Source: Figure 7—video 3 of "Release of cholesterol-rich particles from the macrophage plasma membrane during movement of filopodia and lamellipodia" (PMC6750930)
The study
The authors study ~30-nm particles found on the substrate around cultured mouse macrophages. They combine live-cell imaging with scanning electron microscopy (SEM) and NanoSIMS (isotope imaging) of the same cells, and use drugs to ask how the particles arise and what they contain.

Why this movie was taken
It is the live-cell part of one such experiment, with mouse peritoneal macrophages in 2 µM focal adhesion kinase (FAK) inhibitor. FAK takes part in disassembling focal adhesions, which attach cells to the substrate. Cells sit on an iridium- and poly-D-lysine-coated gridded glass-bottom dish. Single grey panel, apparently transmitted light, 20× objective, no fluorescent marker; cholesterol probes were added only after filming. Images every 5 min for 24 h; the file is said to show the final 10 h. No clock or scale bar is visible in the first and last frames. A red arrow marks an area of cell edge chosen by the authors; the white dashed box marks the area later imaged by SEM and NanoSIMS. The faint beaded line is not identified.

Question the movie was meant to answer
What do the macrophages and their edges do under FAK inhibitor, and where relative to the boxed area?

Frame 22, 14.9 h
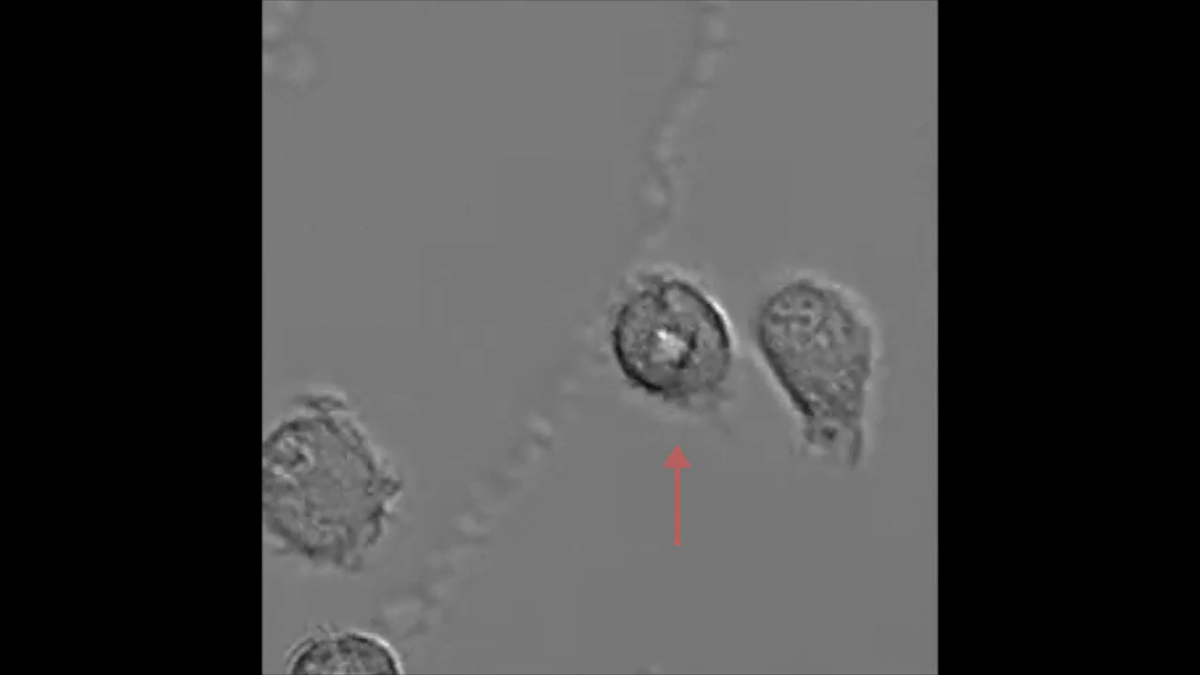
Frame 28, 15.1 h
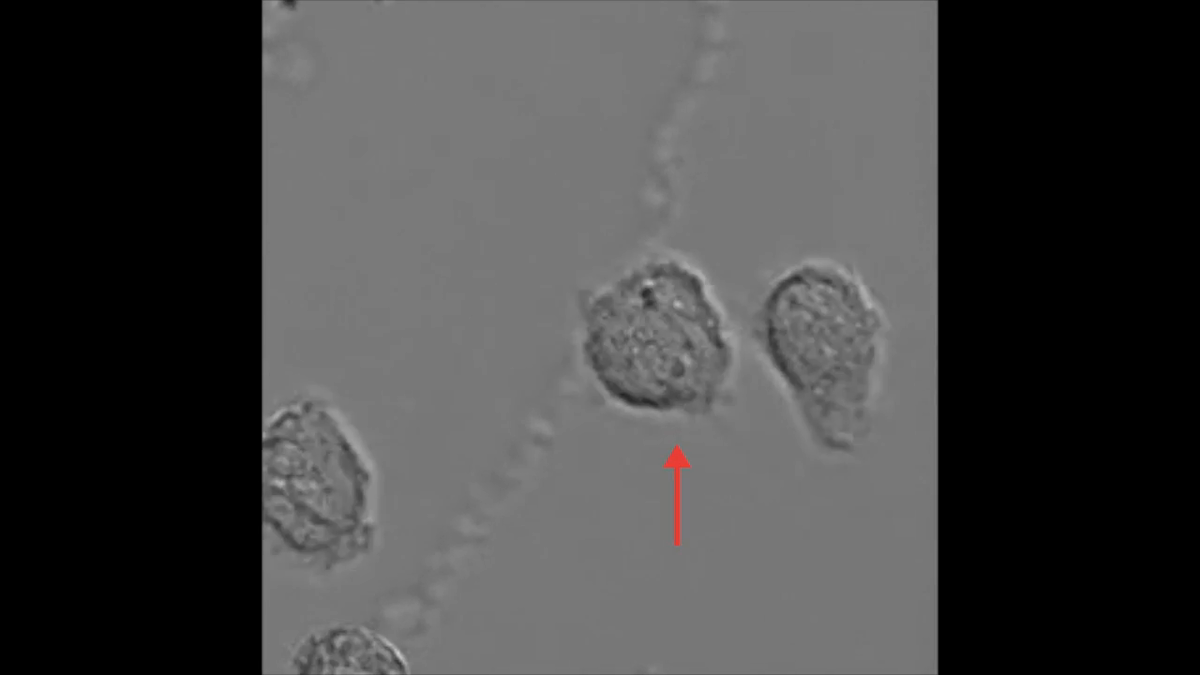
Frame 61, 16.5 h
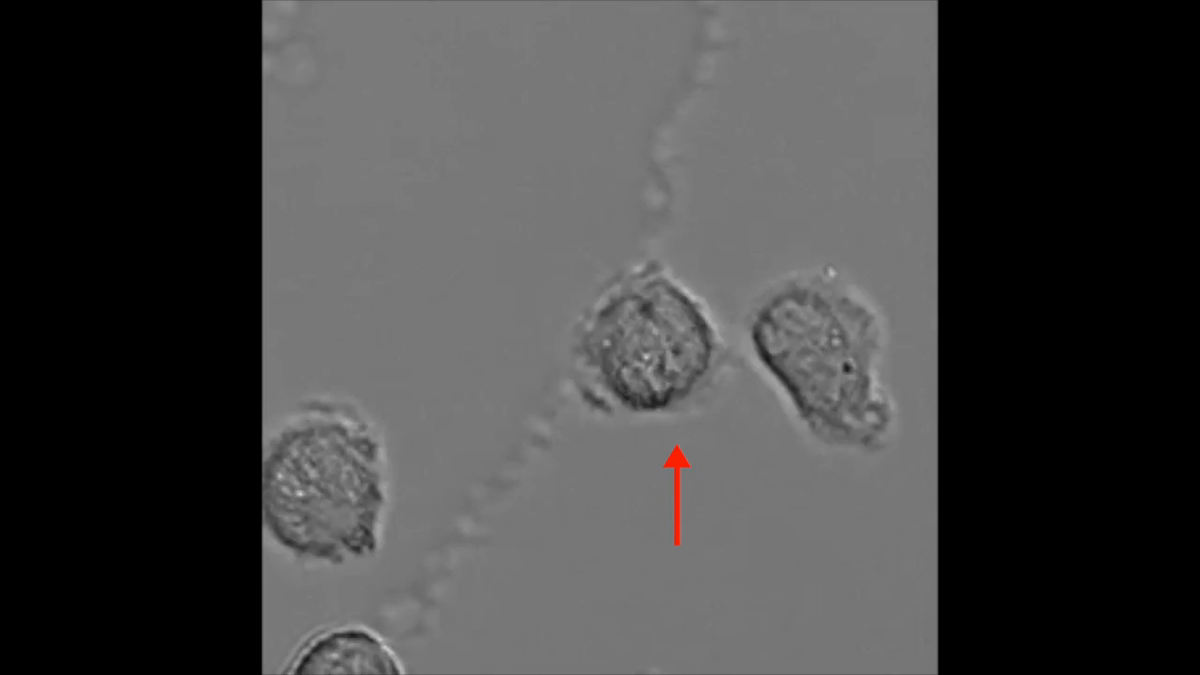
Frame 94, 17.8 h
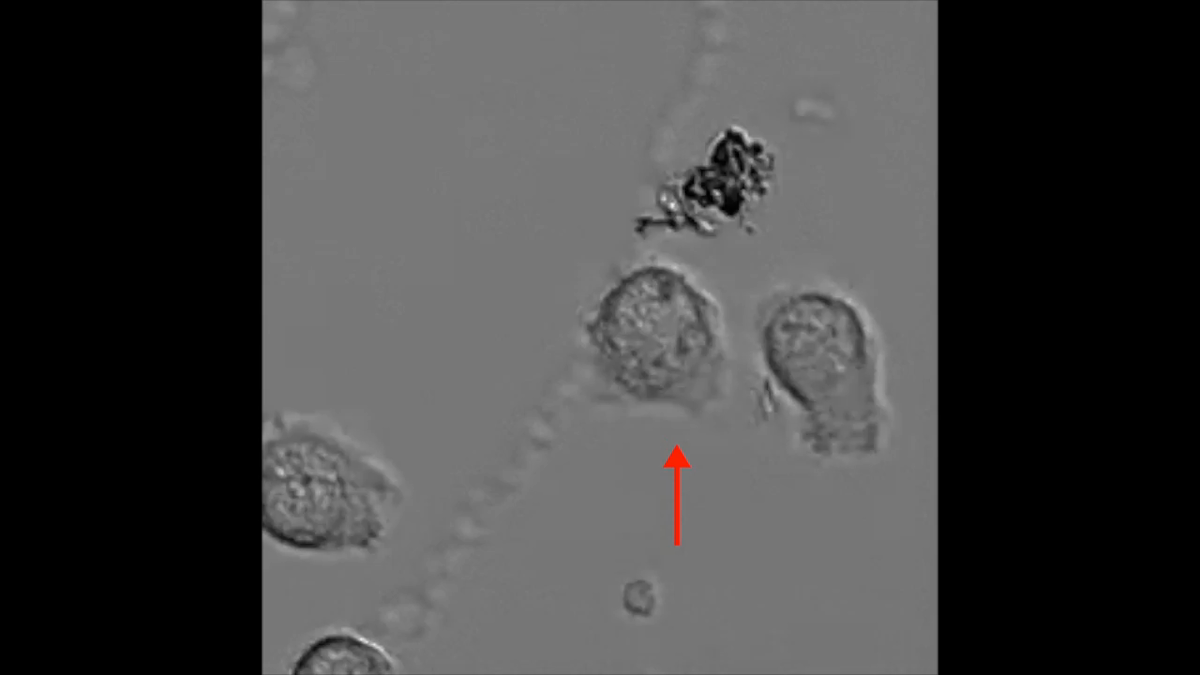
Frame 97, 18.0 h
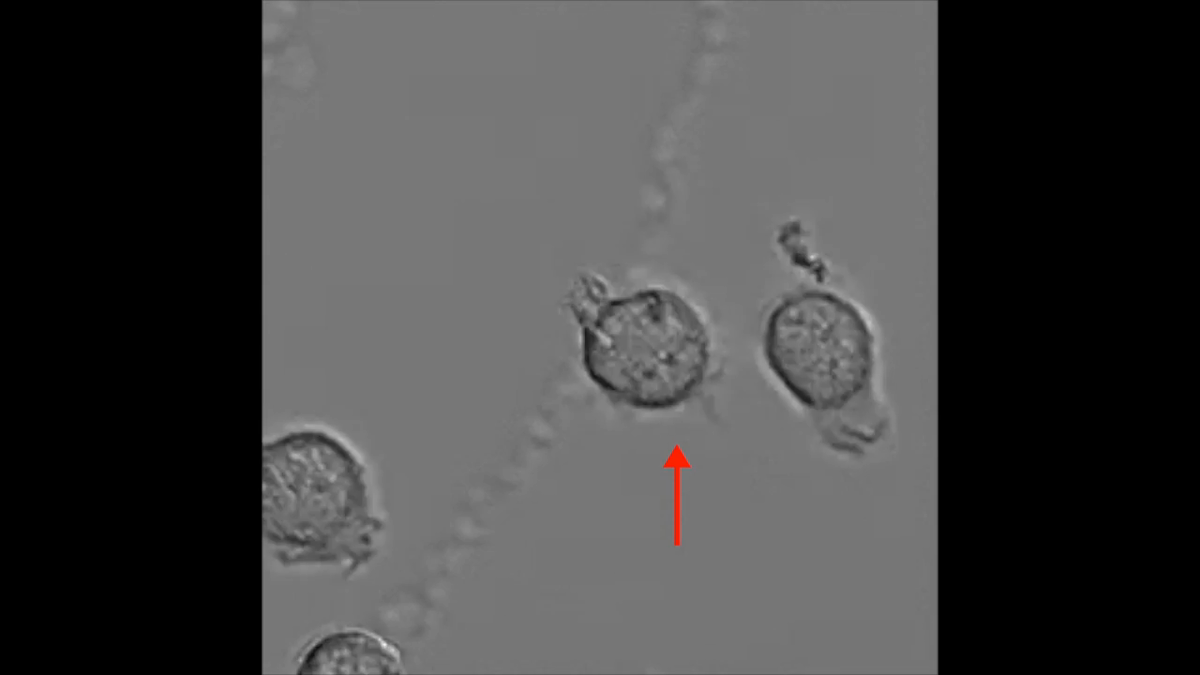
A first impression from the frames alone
Strands, spikes and pointed corners keep returning to nearly the same patch of substrate for over nine hours. Frames show thin strands, tapered processes or pointed corners from this corner at about 14.5-16.0, 17.7-18.3, 20.0-20.2, 21.8, 22.3 and 23.4 h. By eye on the fixed close-up, many of their tips or bases fall within a small fraction of a cell width of each other on the ground, although the body shifts, contracts and fully clears the site between episodes. This is tighter than the notes' statement that a corner is revisited. Other cell types are known to regrow along retraction fibres. Inference: the patch may keep residual adhesions, unresolved fibres or deposited membrane that re-seed attachment. If so, repeated detachment at one anchor could concentrate the ~30-nm particles there. A shared intracellular cause, or attention drawn by the arrow, could also explain it.

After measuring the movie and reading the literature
One stuck strand, not a repeatedly chosen spot
In one cell, the strand that seems to keep returning to one spot is, early on, a single thin strand staying in place on the dish for one to two hours while the cell body shifts beside it, and later processes appear there hardly more often than elsewhere around the cell.

The reader saw strands and pointed corners returning for nine hours to one patch beside a macrophage in FAK inhibitor. I asked whether something comes back or something stays. Three tests needed for the reader's cause are missing: registration to SEM, particle counts, and any label for membrane or adhesion.

The movie has 82 distinct images and drifts by several pixels. After correction, one straight strand runs down and right from the central cell in the early median, frames 1-49; none of the other three cells in view has one. It is dark on its line in 17 of 17 images, but a stricter detector finds it in 11 of 17, and in 10 of 10 from 14.9 to 16.0 h. Its position varies by about 1.4 px in 16 fits, against 6.7 px for a crudely measured body, with no correlation. It therefore seems held by the substrate. That it is a retraction fibre or anchored filopodium is inferred.

The track is then nearly empty for 1.8 h, apart from frame 55. Seven later images, in four episodes, have strands close to it; those at 85, 88, 190 and 229 miss it. The sector is occupied in 8 of 60 late images, while other sectors reach 7 of 60. Tight return for nine hours fails: two of the last three events cited miss the track, and frame 202 has no strand on it. Against a simple story of loss, a faint mark stays on the track in every later median, 4 to 7 background SDs deep but mostly under one grey level. It may be compression residue or a real remnant.

Repeated protrusion at roughly one place was also seen by eye in both vehicle movies viewed, most clearly in one cell whose ruffle reaches the same lower-left point in most of 16 images. In that sense it does not need FAK inhibitor. A fixed strand was not seen in the one other FAK movie, a weak negative.

The paper shows this cell by SEM and NanoSIMS: a broad, fairly even particle lawn without a visible excess at the corner, and several probe-rich strands from both cells. I could not match one to the movie. The text read explains particles as anchored membrane torn off.

Fibres that outlast rounding and guide respreading are known in dividing epithelial cells, and footprints bias movement in MDCK cells. What is left is one unlabelled macrophage example. Whether later strands regrew on a remnant is open and needs membrane and paxillin labels in new cells.

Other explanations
1. Residual adhesion or membrane re-seeds strands on the old track. For: seven late images in four episodes fit within about 4 px; frame 151 is strong (-10.8); a faint remnant is not excluded. Against: 8 of 60 images in the sector versus up to 7 of 60 elsewhere; the search window favours the track; four late images have processes that miss it. About 12% for the late episodes.
2. A persistently active side of the cell. For: late processes spread over 24-57 deg; a vehicle cell pushes to one lower-left point in most of 16 images viewed, faint in 529 and 617. Against: the early strand does not follow the body. About 60% for the late episodes; not tested directly.
3. Scratch or debris. For: straight, fixed, faint mark throughout. Against: contrast goes from -2.7 to about -0.6 and to -10.8 with a process joined to the cell. About 10% for the early strand.
4. Codec or drift artefact. The strand is already in image 1 and drift is corrected. Under 5% for the early strand; plausible for the late faint mark. Grainy images, consistent with keyframes, are 1, 91 and 181.

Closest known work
Nearest opened: PMC7614879. Retraction fibres and adhesions persist through mitotic rounding and guide daughter cells back into the old footprint. Same: fibres stay on the ground while the body contracts. Differs: mitosis, MCF10A epithelial cells, fibres perturbed. Left as new here: only one unlabelled example of a lasting strand in an interphase-like mouse macrophage under FAK inhibitor; guidance of regrowth is not shown.
PMC8257581 (opened): MDCK cells leave long-lived footprints that bias later movement. Differs: whole-cell paths on fibronectin lines.
PMC6750930 (source, opened): same cell; anchored membrane left behind; no lasting strand or site return in the passages read.
PMC4167701 (not opened, abstract): filopodia shaft adhesions mature with local lamellipodial advance and retraction.
PMC7617726 (not opened, abstract): migrasomes on retraction fibres.

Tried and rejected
The first body segmentation merged the two cells in many frames; the mask used for the centroid in a check was a simplified version cut at a fixed x, so body SD may be inflated. A free strand search locked on to the body edge; replaced by one limited to ground outside the cell, whose window favours the old track. Background best scores reach -2.4 at the 5th percentile, so weaker late fits were discounted. Some other-angle nulls in a check hit the arrow or cell bodies (minimum about -12), so late ranks of 0.04-0.08 are uninformative. FAK video 4 registered poorly late. The crop in a check missed most of the vehicle cell; a check replaced it. SEM registration was tried from the box and abandoned because box placement differs between panels. No call budget remained for further tests at this revision.

